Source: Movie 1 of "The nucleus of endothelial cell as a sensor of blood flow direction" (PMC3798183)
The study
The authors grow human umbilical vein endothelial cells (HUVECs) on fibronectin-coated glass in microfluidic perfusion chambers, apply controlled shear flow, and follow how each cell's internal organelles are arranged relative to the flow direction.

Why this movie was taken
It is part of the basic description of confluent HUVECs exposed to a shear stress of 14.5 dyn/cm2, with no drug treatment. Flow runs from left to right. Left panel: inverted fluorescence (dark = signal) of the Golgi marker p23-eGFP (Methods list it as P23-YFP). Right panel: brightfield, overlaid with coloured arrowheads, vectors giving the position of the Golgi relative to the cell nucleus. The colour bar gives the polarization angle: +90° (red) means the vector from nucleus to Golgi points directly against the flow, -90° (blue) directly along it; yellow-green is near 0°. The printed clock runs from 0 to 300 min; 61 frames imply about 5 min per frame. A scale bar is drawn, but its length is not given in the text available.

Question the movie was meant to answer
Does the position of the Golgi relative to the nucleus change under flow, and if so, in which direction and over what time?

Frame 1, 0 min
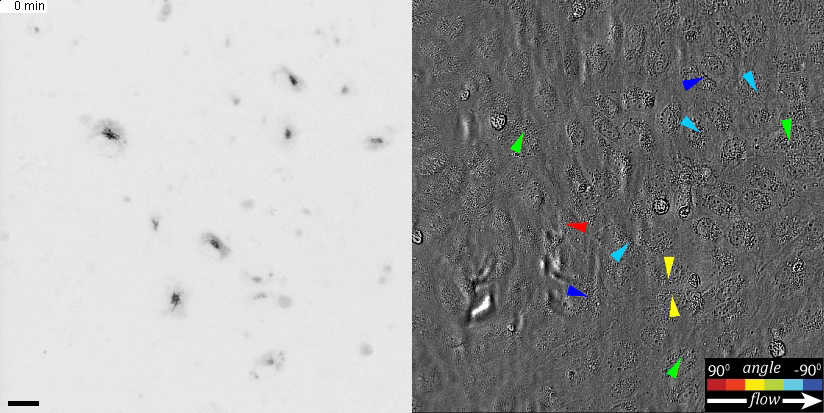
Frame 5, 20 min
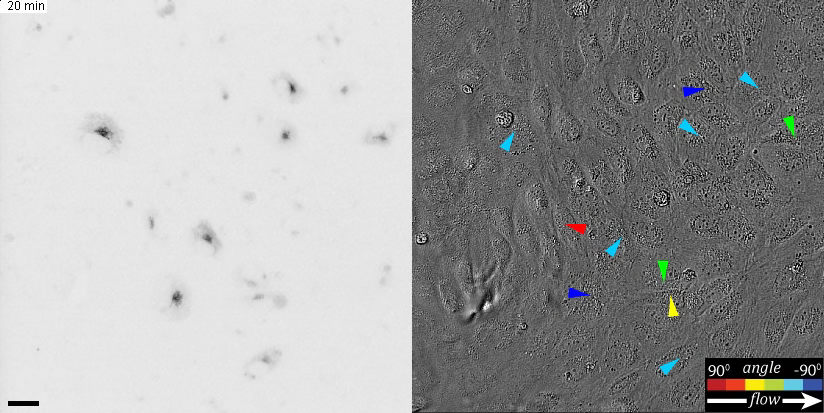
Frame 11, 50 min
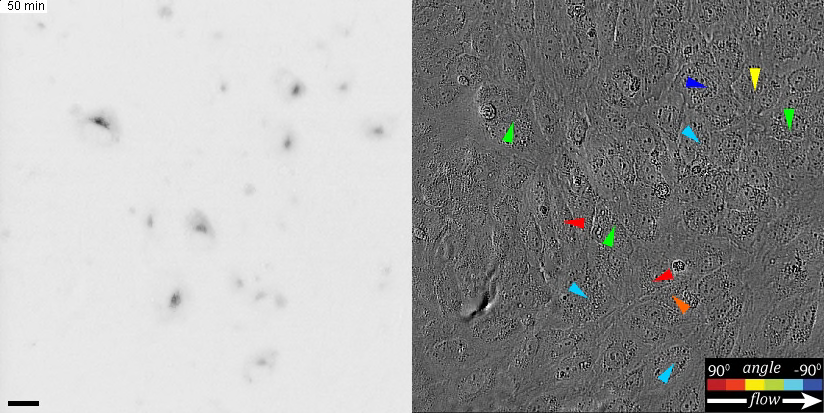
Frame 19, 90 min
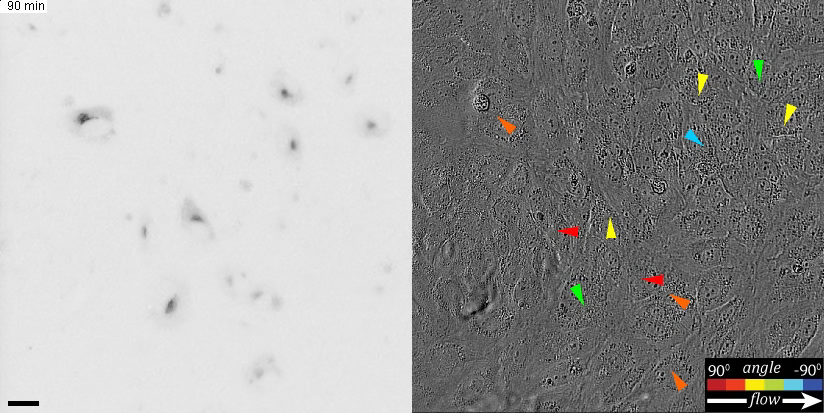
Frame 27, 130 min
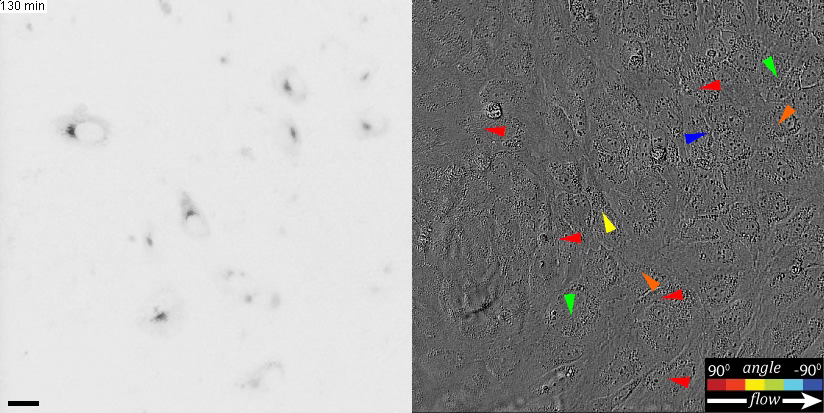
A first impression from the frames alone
Labelled cells move in opposite directions by region although nearly all point upstream. Seen: over 300 min the lowest upstream cell moves upstream by more than four scale bars, the two lower-middle cells by about one and a half to two, and the lowest cell by somewhat less than one. All of these also shift away from the upper part of the view. In the upper downstream part, the uppermost central and uppermost downstream cells move downstream by roughly one to one and a half bars, and two others shift slightly downstream. The bright refractive feature near the lower upstream edge stays almost fixed, so neither stage drift nor rotation of the view explains this. The notes used opposite movements only to reject drift and did not report the regional sorting. Inference: the confluent layer may contain a collective shear-like or vortex-like motion that coexists with uniform Golgi polarity, so polarity would not set migration direction for the group. Eleven arrowheads are few, and their positions change slightly as they rotate.

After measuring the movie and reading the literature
Endothelial sheet moves unevenly under flow
In one field of human vessel-lining cells under flow, six of six lower cells shifted against the flow and four of four upper downstream cells shifted with it, but only two of those four also carried their Golgi downstream, and two-way streams of such cells under flow are already published.

Endothelial cells under steady flow turn so that the Golgi lies upstream of the nucleus. The first reader noticed that meanwhile labelled cells in different parts of the field travel in opposite directions, and inferred that polarity does not set migration direction for the group.

No static control, second comparable field, nuclear label or firm drift marker exists, so the cause cannot be tested. The displacements can. Of 11 labelled cells, 4 of 4 in the upper downstream region end downstream (13-44 px), 6 of 6 in the lower region end upstream (10-107 px), and one stays put (31 px = 20 µm). Because arrowheads rotate, I measured the unlabelled sheet with arrows masked: +18 px per 300 min in the upper downstream region, -23 px in the lower one, agreeing with the tracks, recovering an imposed shift and collapsing on mismatched frames. Masks alone give no signal. Neighbouring areas move together over about 50-70 µm and oppositely beyond 130 µm, a pattern of shear and spreading rather than a vortex. Far from arrows the signs persist, though the lower region then has few windows.

The Golgi tell a narrower story. Only 2 of 4 upper downstream Golgi moved downstream (+29, +6, -2, -1 px), against 6 of 6 lower Golgi upstream. Before these upper cells polarise, the nucleus moves downstream in 11 of 12 cell-hours and the Golgi in 6 of 12. Much of their apparent migration is the nucleus passing to the other side of the Golgi, which is repolarisation itself. The regional difference remains, because lower cells repolarise while moving upstream.

Among cell-hours already polarised upstream, lower cells move upstream in 16 of 18, and upper ones downstream in 4 of 8, upstream in 1 (nucleus and Golgi agreeing). This leans towards the reader, but the upper mean of 3.5 px/h is no larger than drift estimates from one window size. I withdraw an earlier idea that an upstream Golgi brakes the downstream domain: other regions changed too and the Golgi did not slow.

The source paper's four figures and supplement show no displacement or velocity. In Movie 2, 6 of 8 fully tracked cells go upstream and 2 downstream, with drift unresolved. PMC9120158 already reports antiparallel HUVEC streams under 20 dyn/cm2, with Golgi polarization under the same shear, and local coordinated domains without flow. What is left is a short live example in the same 11 cells. A gap beyond the lower upstream edge is not excluded.

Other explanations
(a) Drift, rotation or zoom as the whole cause: about 5%. Against: opposite signs, affine R2 only 0.27, local correlation. For: non-zero divergence, drift estimates up to about 4 px/h in one window size; zoom is not independently excluded. It could account for the small late downstream motion.
(b) Arrow rotation alone: about 3%. Against: unlabelled brightfield moves the same way. It does inflate cells 2 and 3.
(c) Nuclear displacement as the whole cause of the upper downstream motion: about 20%. For: Golgi net displacement small in 3 of 4 cells; nuclei downstream in 11 of 12 unpolarised cell-hours. Against: Golgi of cell 0 +29 px. Drag as the force behind it is the authors' proposal, untested here.
(d) Early flow-specific antiparallel streams as in PMC9120158 rather than generic sheet motion: about 35%, overlapping the best reading. For: opposite motion along flow. Against: no static control, no periodic bands, weak persistence.
(e) Motion towards an unseen gap or edge near the lower upstream side: about 10%. For: outward divergence. Not excluded.

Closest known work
PMC9120158 (opened) is nearest: flat HUVEC monolayers under 2 Pa (20 dyn/cm2) for 24 h form antiparallel streams along flow (Fig. 5c); cells under the same shear show clear nucleus-Golgi polarization (Fig. 4b); flat static sheets show local coordinated domains. Same: cell type, comparable shear, opposite motion in a polarised layer. Differs: 24 h not the first 5 h; polarization measured in fixed layers, not in the tracked cells; downstream streams faster by about 20%, whereas here the upstream side is faster. Left as new: one short live example with Golgi and motion in the same 11 cells.
PMC13731646 (opened): shear gradients double motion correlation length in microvascular endothelium; uniform shear did not change direction or speed.
PMC10629497 (not opened; abstract): HeLa collective migration independent of Golgi orientation, no flow.
PMC4798962 (not opened; abstract): polarization and migration against flow.

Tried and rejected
Withdrawn from my earlier draft: that an upstream Golgi brakes the downstream domain. Brightfield there fell from +4.7 and +5.3 to +1.8 px/h, but upper upstream and middle regions also turned upstream then (+3.8 to -4.1 and 0.0 to -3.7); relative to the field median the upper downstream region goes +5.2, +3.6, +2.7 px/h; and the Golgi themselves do not slow (+0.7 before, +3.0 px/h after polarising). Only the nuclear component falls (+10.0 to +3.9).
Also rejected: a vortex (curl barely above zero). The first PIV grid gave false ±300 px values beside the colour bar; that corner is excluded later. A 64 px grid left 1 lower window >40 px from arrows, so a 40 px grid was used. A search for fixed specks found only the image border. One script failed and was rerun. Golgi positions come from a centroid tracker with median 5-7 px offset from the arrow tip; nuclei are estimated from the arrow tail, not segmented.

